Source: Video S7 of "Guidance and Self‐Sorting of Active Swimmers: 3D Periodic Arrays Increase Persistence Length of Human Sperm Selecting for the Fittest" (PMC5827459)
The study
The authors use computer simulations to design a flow-free microfluidic channel filled with regularly spaced pillars (SPARTAN). They load raw human semen at the inlet and examine how sperm with normal and abnormal shapes move through the array.

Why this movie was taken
It is an experimental example of a sperm of abnormal shape, classed by the authors as bent-neck, inside the array. Bright-field imaging, no fluorescent marker, single panel. The regularly spaced round objects are the pillars (10 µm diameter, channel 50 µm high). The white ellipse was added by the authors to mark the region of interest. The spacing is not stated for this movie; by the scale bar it looks close to the 30 × 26 µm design. Methods give 10 frames per second for 10 s; the printed clock runs from 00:00 to 10:00 s. Scale bar 20 µm.

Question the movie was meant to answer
How does a sperm with this abnormal shape behave among the pillars over 10 s?

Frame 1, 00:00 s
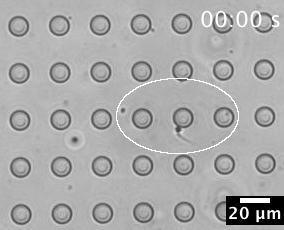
A human sperm swims by bending its flagellum: dynein motors, fuelled by ATP, slide the axonemal microtubules past one another, and bending waves travel from the neck toward the tip and push the head forward. The neck couples this motor to the head, so its geometry helps set the direction of thrust. In a normal cell, head and tail are nearly aligned and the time-averaged path is fairly straight. A bent neck holds them at an angle, which should make the thrust off-axis and add a turning torque. In other work, sperm also tend to stay near and follow solid walls. With no imposed flow, transport here must come mainly from the cell's own swimming, so the array tests whether this sperm can make net progress through the roughly 16–20 µm gaps between pillars or is held up by them.

At the start, the sperm is at a pillar: its compact dark head touches or nearly touches the wall, and the tail leaves from the head's outer side and slants into the open gap. Only the first 13 µm or so of tail is obvious, but a faint continuation arcs back toward the neighbouring pillar and brings the traceable length to about 35 µm, close to the usual 40–50 µm. The flagellum therefore does not look badly shortened. The neck angle is not clearly resolved, and one frame cannot show whether the flagellum is beating or the head is stuck.

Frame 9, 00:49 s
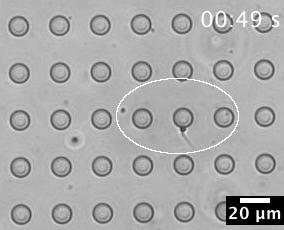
The sperm shifts around the pillar wall, so its head is not stuck there. The clock's last two digits roll over at 60, so frames are about 0.1 s apart and this interval lasts about 0.8 s. The head jumps forward and partly back, then creeps on, ending about 3 µm, some 20° of arc, farther round without visibly leaving the wall, while nearby debris stays in place, which argues against drift. That is about 4 µm/s net, whereas normal human sperm in other work commonly swim at several tens of µm/s. Probably much of the flagellar thrust presses the head into the wall, and only a small sideways part moves the cell.

The near part of the tail goes from curved to straighter and swings to stand further off the wall, while its faint far part turns back more sharply. The bend has thus moved along the flagellum, which is probably active, although frames this far apart cannot resolve its beat. The head slides toward the side its tail slants to, not ahead of a trailing tail as in ordinary wall-following. Off-axis thrust from a bent neck could explain this, but so could an uneven beat, and the neck angle remains unresolved.

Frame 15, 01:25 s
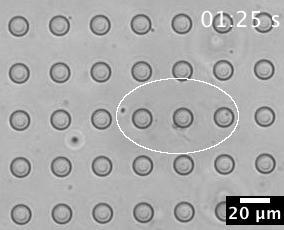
The sperm reverses its slide but still does not leave the pillar. The head hesitates at first, with a backward shift of about 2 µm and partial return, then moves rapidly in the last 0.2 s, ending roughly 5 µm and 40° around the wall from where it was at 00:49, past its starting point. That final burst averages about 23 µm/s, so weak propulsion alone cannot explain the earlier slow creep. The tail's curvature changes during the hesitation, supporting an active flagellum, and the tail now trails the head, closer to ordinary wall-following.

As it moves, the head and tail both fade while pillars and debris stay sharp, and traces of head and tail appear in more than one place. The cell is therefore probably moving fast within a single exposure, which smears it; a tilt or a roll of the flattened head could add to the fading. A roll could also turn off-axis thrust from a bent neck the other way, reversing the slide, but a changed beat would do the same. The reversal weakens my earlier suggestion of a steady sideways thrust.

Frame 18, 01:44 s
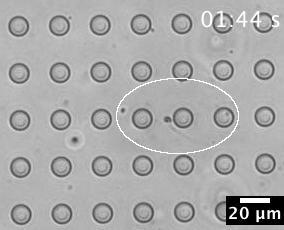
The sperm breaks free of the pillar. Its head first creeps about 2.5 µm farther around the wall in 0.2 s, continuing the reversed slide, then swings outward into the gap by more than 4 µm in the last 0.1 s, leaving clear fluid between most of the head and the wall. That step equals roughly 40 µm/s, within the usual range for a swimming human sperm, but part of it may be a head swing rather than forward progress. The tail still trails back past the pillar, so thrust now points along the opening and less of it is spent pressing on the wall.

The head had already darkened again while still sliding on the wall and is sharp as it leaves, so the fading at 01:25 was brief and did not mark lasting travel along the pillar's height. It now looks hooked, curling on the side where the faint tail begins, the first sign here of a sharp bend at the neck. A folded midpiece, retained cytoplasm or a tilted head could look similar, and one frame does not settle it.

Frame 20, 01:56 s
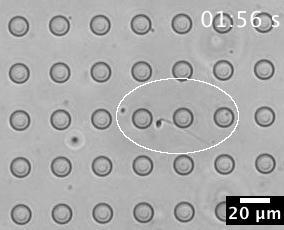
The sperm carries on across the gap and now shows its abnormality clearly: the head hangs at about 90° to the tail, with the bend at or just behind the neck. This makes the hook at 01:44 more likely a true bend than retained cytoplasm or head tilt, although a folded anterior midpiece could still look like this. The head advances about 6 µm in 0.2 s, roughly 30 µm/s, to within a few µm of the neighbouring pillar.

Nearly 40 µm of tail is now visible, running back past the first pillar, which confirms that the flagellum is close to normal length. The tail lies along the travel direction while the head points sideways, so the flagellum can evidently drive the cell with its head held broadside, probably at a cost in drag and turning torque. Midway, head and neck form a faint, flatter arch. It is about as dark in total as the sharp head but spread out, so much of it is probably smear from fast movement; rolling out of plane or a flexible neck could also flatten it.

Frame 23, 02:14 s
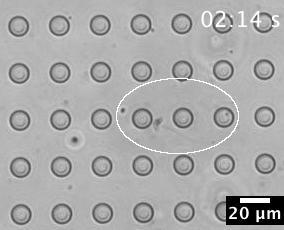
The sperm nearly stops advancing beside the second pillar and spends its effort turning. Over 0.3 s it gains only about 1 µm along its former path, after crossing the gap at roughly 30 µm/s. The head first swings sideways by about 2.5 µm, to its hanging side, with the hook intact. It then becomes a faint, oblique smear within about a micrometre or two of the wall. No firm contact is visible, so the pillar may hinder the cell through near-wall drag or contact out of focus, although a pause in the beat would also slow it.

The smear resembles 01:25 and the faint arch midway through the crossing, and again the pillars stay sharp. It probably records a head turning quickly within one exposure, so by itself it does not show a climb out of focus. A roll that sweeps the bent head around the tail axis is one such turn; a swing about the neck is another. The hook's persistence until then favours a fairly stiff bend, but blur hides the neck now. The faint tail appears to run more directly past the first pillar, so the flagellum has probably changed shape or swung too.

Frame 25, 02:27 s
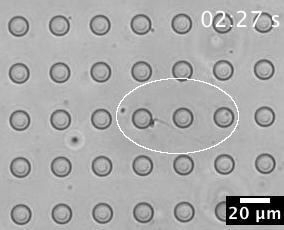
The sperm resumes its advance and docks against the second pillar. Its head moves roughly 4 µm toward and along the wall in 0.2 s, about 20 µm/s, meeting the wall by about 02:20 and then shifting against it. Having had room to move closer, the cell was probably not held by firm contact at 02:14; a turn or a brief weak phase of the beat explains that pause better.

The head first looks compact and pointed roughly at the wall, then lies along it while the tail leaves almost at right angles into the gap. The hook thus reappears after the blur and persists during contact, supporting a fairly stiff bend. The tail line also moves from one side of the head to the other between these two views, which fits a partial roll. The first 10 µm or so of visible tail changes from nearly straight to arched, so the flagellum is probably still beating. With the tail behind and the head broadside, thrust should now push the cell largely into the pillar, but 0.1 s of contact cannot show lasting capture.

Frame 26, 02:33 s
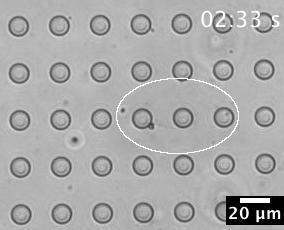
The sperm stays against the second pillar but rolls or tilts there and slides along the wall. In 0.1 s the head's centre shifts about 2 µm, some 15–20° around the pillar, toward the side the head was hanging. Part of that apparent shift probably comes from the changed head orientation, so it is not a clean swimming speed. Contact therefore has not pinned the cell, although the bent head is not carrying it clear of the pillar either.

The elongated head becomes a compact, dark-rimmed body with a bright centre, nearly in line with the tail. A stiffly bent head rolled about a quarter turn would point along the viewing axis and look like this, though a flexing neck or a focus change could mimic it. The near tail also changes from a distinct arch to a faint, straighter line across the gap, consistent with rolling or beating out of plane. The loss of the visible hook thus does not show that the neck straightened.

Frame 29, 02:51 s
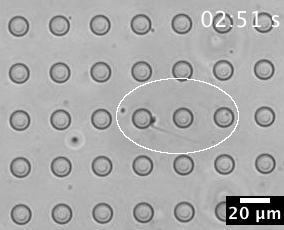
The sperm makes almost no net advance and stays at the second pillar, where its head mainly turns about the neck. For about 0.2 s the head barely shifts, elongating at first and then fading to a smear. In the last 0.1 s it sharpens and its centre jumps about 4 µm, some 30° around the wall, while the tail's root remains close to where the head had been. This looks more like a head swing than a slide of the whole cell.

The hook reappears, head lying along the wall and tail leaving at about 90°, so the neck had not lastingly straightened. At 02:39 the head seemed to sit on the other side of the tail line; if so, a roughly half-turn roll of a stiffly bent cell fits best, though a flexing neck could also flip it. About 30 µm of tail is now visible, swung roughly 10° and nearly straight behind the neck, so thrust probably still presses the cell into the pillar.

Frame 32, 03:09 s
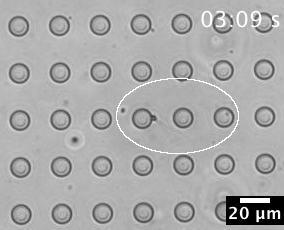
The sperm remains held up at the second pillar, where it keeps turning without getting past. Over about 0.3 s the head first shifts roughly 2 µm, slightly outward and around the wall, then settles back against it and barely moves. The cell therefore continues to rock against the pillar, and nothing yet suggests firm adhesion.

The head changes from lying along the wall to a compact, lobed body projecting from it. The visible tail shortens to a faint stub and its root moves from beside the wall to the head's outer side. This resembles the compact view at 02:33, so its return after a hooked phase supports rolling of a stiffly bent cell, though neck flexing or tilt remains possible. The fading tail probably leaves focus or smears rather than stopping.

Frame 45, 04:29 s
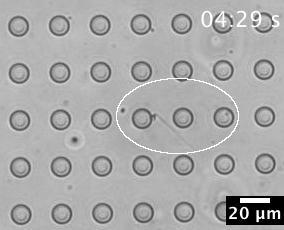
The sperm makes no net progress for about 1.3 s and remains held at the second pillar, bringing its stay there to roughly 2 s. Its head first blurs and swings about 40° around the wall within 0.2 s, then returns within about 0.3 s. Head and tail smear during the swing, with two tail lines in some frames, as expected of a fast turn. That excursion argues against firm adhesion until then. For the last 0.6 s or so the head mostly changes its apparent shape in place, so a weak or temporary attachment is possible.

The flagellum does not look limp: after the swing the tail reappears as an arch, then straightens across the gap with some 30 µm visible. It points obliquely at the pillar, so its thrust is probably pressing the head into the wall, with too little sustained sideways push to steer around it.

The tail root moves to the wall side of the head after the swing and later returns to the outer side, while the head alternates between hooked, ring-like and forked views. Both changes suggest rolling. The forked view, with one arm meeting the wall and another hanging beside it, makes a folded midpiece or retained cytoplasm more plausible than I allowed at 01:56.

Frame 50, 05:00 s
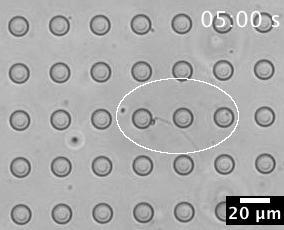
The sperm creeps around the second pillar but still does not get past it, and its stay there now approaches 2.7 s. Over about 0.5 s the head moves roughly 3 µm, some 25° around the wall, toward the side on which its free arm was hanging. That is only about 7 µm/s, gradual at first with the largest step in the last 0.1 s. The tail root shifts the same way, so this is partly a true slide and not just a head swing, which weakens the temporary attachment I suggested at 04:29.

The flagellum goes from nearly straight to bowed along its whole visible 35 µm or so: its first 10 µm turns to meet the wall more squarely, its middle shifts several µm sideways and its far part bends away. This slow change could be weak bending or a faster beat undersampled at 10 frames per second. Either way, thrust probably still presses mostly into the pillar.

The forked head becomes a compact ring beside the tail root, fitting another partial roll, though a folded midpiece or retained cytoplasm remains possible.

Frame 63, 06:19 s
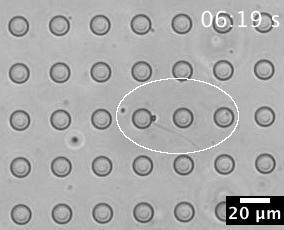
The sperm gains nothing over these 1.3 s: it undoes its recent creep and then settles, still held at the second pillar after about 4 s. Its head first holds its new place for about 0.5 s, then moves back roughly 2 µm, some 16° around the wall, within about 0.2 s, and barely shifts for the last 0.6 s. The slide at 05:00 was therefore not the start of an escape.

During this quick return the tail root crosses to the other side of the head and ends close to the wall, while the far tail keeps nearly the same line. A roughly half-turn roll of a stiffly bent cell about its tail axis would swap them this way; a flexing neck could too. The head becomes a dark, lobed body with a bright halo, probably from tilt or a small focus change.

In the quiet phase the flagellum is nearly steady apart from slow changes in the curve of its far end. Human sperm tethered by the head beat at about 20 Hz [PMC5680276], close to twice the frame rate here, so a regular beat could look slow by undersampling. Yet the tail stays thin where faster movements smeared, so a weak or slow beat is more likely. Continued thrust into the pillar could hold the cell, but temporary adhesion is again possible.

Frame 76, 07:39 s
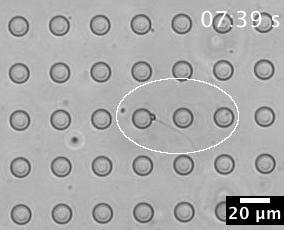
The sperm breaks its quiet spell with two rocks and a turn but stays held at the second pillar, now for more than 5 s. The head barely moves for the first 0.4 s. It then tips about 1–1.5 µm outward and around the wall within 0.2 s and is back against the pillar in the next 0.1 s. About 0.4 s later it rocks again, dipping along the wall and then swinging back by roughly 2 µm in 0.1 s. It ends less than about 1 µm from its starting place. These movements argue against the whole head being glued down, although a small adhesive tether would still allow rocking.

The flagellum is still active: its visible part fades, reappears arched near the neck, then straightens there while its far end curves. As the first rock ends, the tail root moves from close to the wall to the outer side of the head, so thrust again probably points mainly into the pillar.

The head finally shows two dark arms around a bright gap, much like the forked view at 04:29. Rolling of a bent cell fits, but this recurrence also keeps a folded midpiece or retained cytoplasm plausible.

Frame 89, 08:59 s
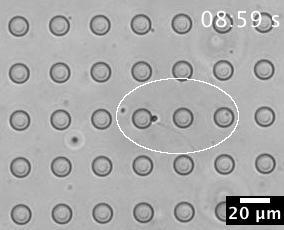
The sperm stays held at the second pillar, now for about 6.6 s, and over these 1.3 s it mainly turns in place. The forked view closes into a dark, compact head with a bright halo by about 8.5 s into the movie, much as at 06:19. Only late in the interval does the head's centre shift, roughly 1 µm outward and around the wall, while a dark part still bridges it to the pillar. That part could be the head's edge, a folded neck or an adhesive contact, so the small shift does not separate thrust-driven trapping from a tether.

The flagellum keeps nearly the same bent shape throughout: its first 20 µm or so lies almost straight and drifts sideways by only about 1 µm, while its fainter far end stays turned away. Such a held curve suggests a weak or slow beat, though undersampling is not excluded. With the near tail still pointing obliquely at the pillar, any thrust should press inward. The return of the compact view again supports partial rolling or tilting of a bent cell, although a change in focal height would also darken the head and add the halo.

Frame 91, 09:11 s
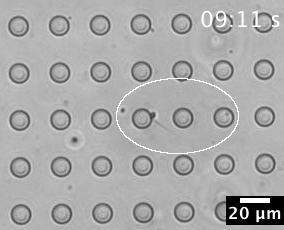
The sperm makes another quick turn against the second pillar, where it has now been held for about 6.8 s. Its head first dips less than 1 µm along the wall. In the next 0.1 s it swings back about 3 µm, some 20–25° around the pillar, and draws slightly closer to the wall. At roughly 30 µm/s this is far quicker than the slow creep at 05:00, so the cell is still being turned forcefully and its flagellum had not stopped beating for good.

The compact head becomes a hook again, lying to one side of the tail line. The tail root moves from the head's outer side to close against the pillar, and the tail behind it sharpens into a nearly straight, steeper line. This resembles the exchange at 06:19 and fits a partial roll of a stiffly bent cell, though a flexing neck could do it. Thrust still probably points obliquely into the wall. With the neck end now nearest the pillar, a small tether there could also act as a pivot.

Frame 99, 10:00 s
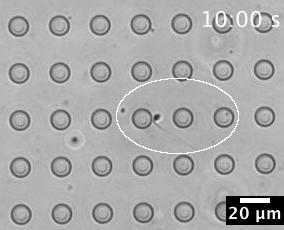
The sperm ends the movie still held at the second pillar, after about 7.6 s there, but its contact has shifted from head to neck. The head moves outward from the wall little by little, by about 2 µm over 0.8 s, with its largest late step in the final 0.1 s. Only then is a thin strip of fluid clear between most of the head and the pillar, while the neck end stays at or very near the wall. This makes adhesion of the whole head unlikely, but a small tether at the neck remains possible.

Head and tail now spread from that point at roughly 90°, so the bend's apex faces the pillar. Flagellar thrust would drive this apex into the wall, with little push to steer around it. The near tail steepens slightly, and close to 30 µm of nearly straight tail stays traceable, so some bending continues, perhaps weakly.

Over 10 s this cell crosses one gap and then stalls. The bent neck probably contributes, but one cell without a normal comparison cannot prove it.

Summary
The sperm moves by bending its flagellum, driven by dynein and ATP, and its neck transmits that force to the head. Here the head hangs at about 90° to the tail, so the cell pushes its head broadside. From 00:00 to about 01:40 the sperm stays at the first pillar, creeping one way around it at about 4 µm/s and then sliding back faster, at about 20 µm/s. It breaks free at 01:44 and crosses the gap at roughly 30 µm/s, showing nearly 40 µm of tail and a clear bend at 01:56. It pauses near the second pillar at 02:14, docks by about 02:20, and remains there for the last 7.6 s or so. There its head rocks, turns and creeps a few micrometres around the wall, but each gain is undone. The tail keeps trailing obliquely across the gap, so thrust probably presses the cell into the pillar. By 10:00 most of the head has moved off the wall, with the neck end still at or very near it. Net displacement over 10 s is only about 16 µm.

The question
This movie answers the question partly. The sperm's behaviour is clear: it can leave a pillar and cross a gap (01:44 to 01:56), but it then stalls at the next pillar from about 02:20 to the end, turning without steering past it (02:51, 06:19, 10:00). The bend is best seen at 01:56 and 10:00. The cause is not settled. A bent neck directing thrust into the wall is plausible, but a small adhesive tether or a weak beat could also hold the cell. There is one cell, no normal sperm for comparison in this movie, and about 10 frames per second is too slow to follow a normal beat. In the companion Video S8, an unmarked sperm of unknown shape covers about 100 µm of a similar array in about 4 s, so such an array does not stop every cell.

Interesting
The head alternates between hooked, compact and forked views, and the tail root changes sides (06:19, 09:11). At about 05:40 it does so within 0.2 s while the far tail keeps its line. This could mean that a stiffly bent cell rolls, sweeping its head around the tail axis. I am moderately confident; neck flexing could mimic it. The faint views (01:25, 02:14) are weaker evidence, because they fall where the head moves fastest and are probably motion smear. High-speed, multi-plane imaging would separate these.

The contact point moves from head to neck by 10:00, with the bend's apex facing the pillar. The bend may act as a pivot that thrust pushes into the wall, or the neck may be tethered. In mouse sperm, attachment at the base of the head prevents rolling except during brief releases [PMC4354980], so if the side changes here are rolls, a firm, constant tether is less likely. My confidence is low to moderate. Coating pillars against adhesion, or stopping the beat and watching whether the cell drifts free, would test this.

The forked head views (04:29, 07:39) suggest that the defect may include a folded midpiece or retained cytoplasm as well as, or instead of, a simple bent neck. My confidence is low, because focus and tilt change the outline. Labelling mitochondria, DNA and membrane, or electron microscopy of the recovered cell, would show which parts form the arms.

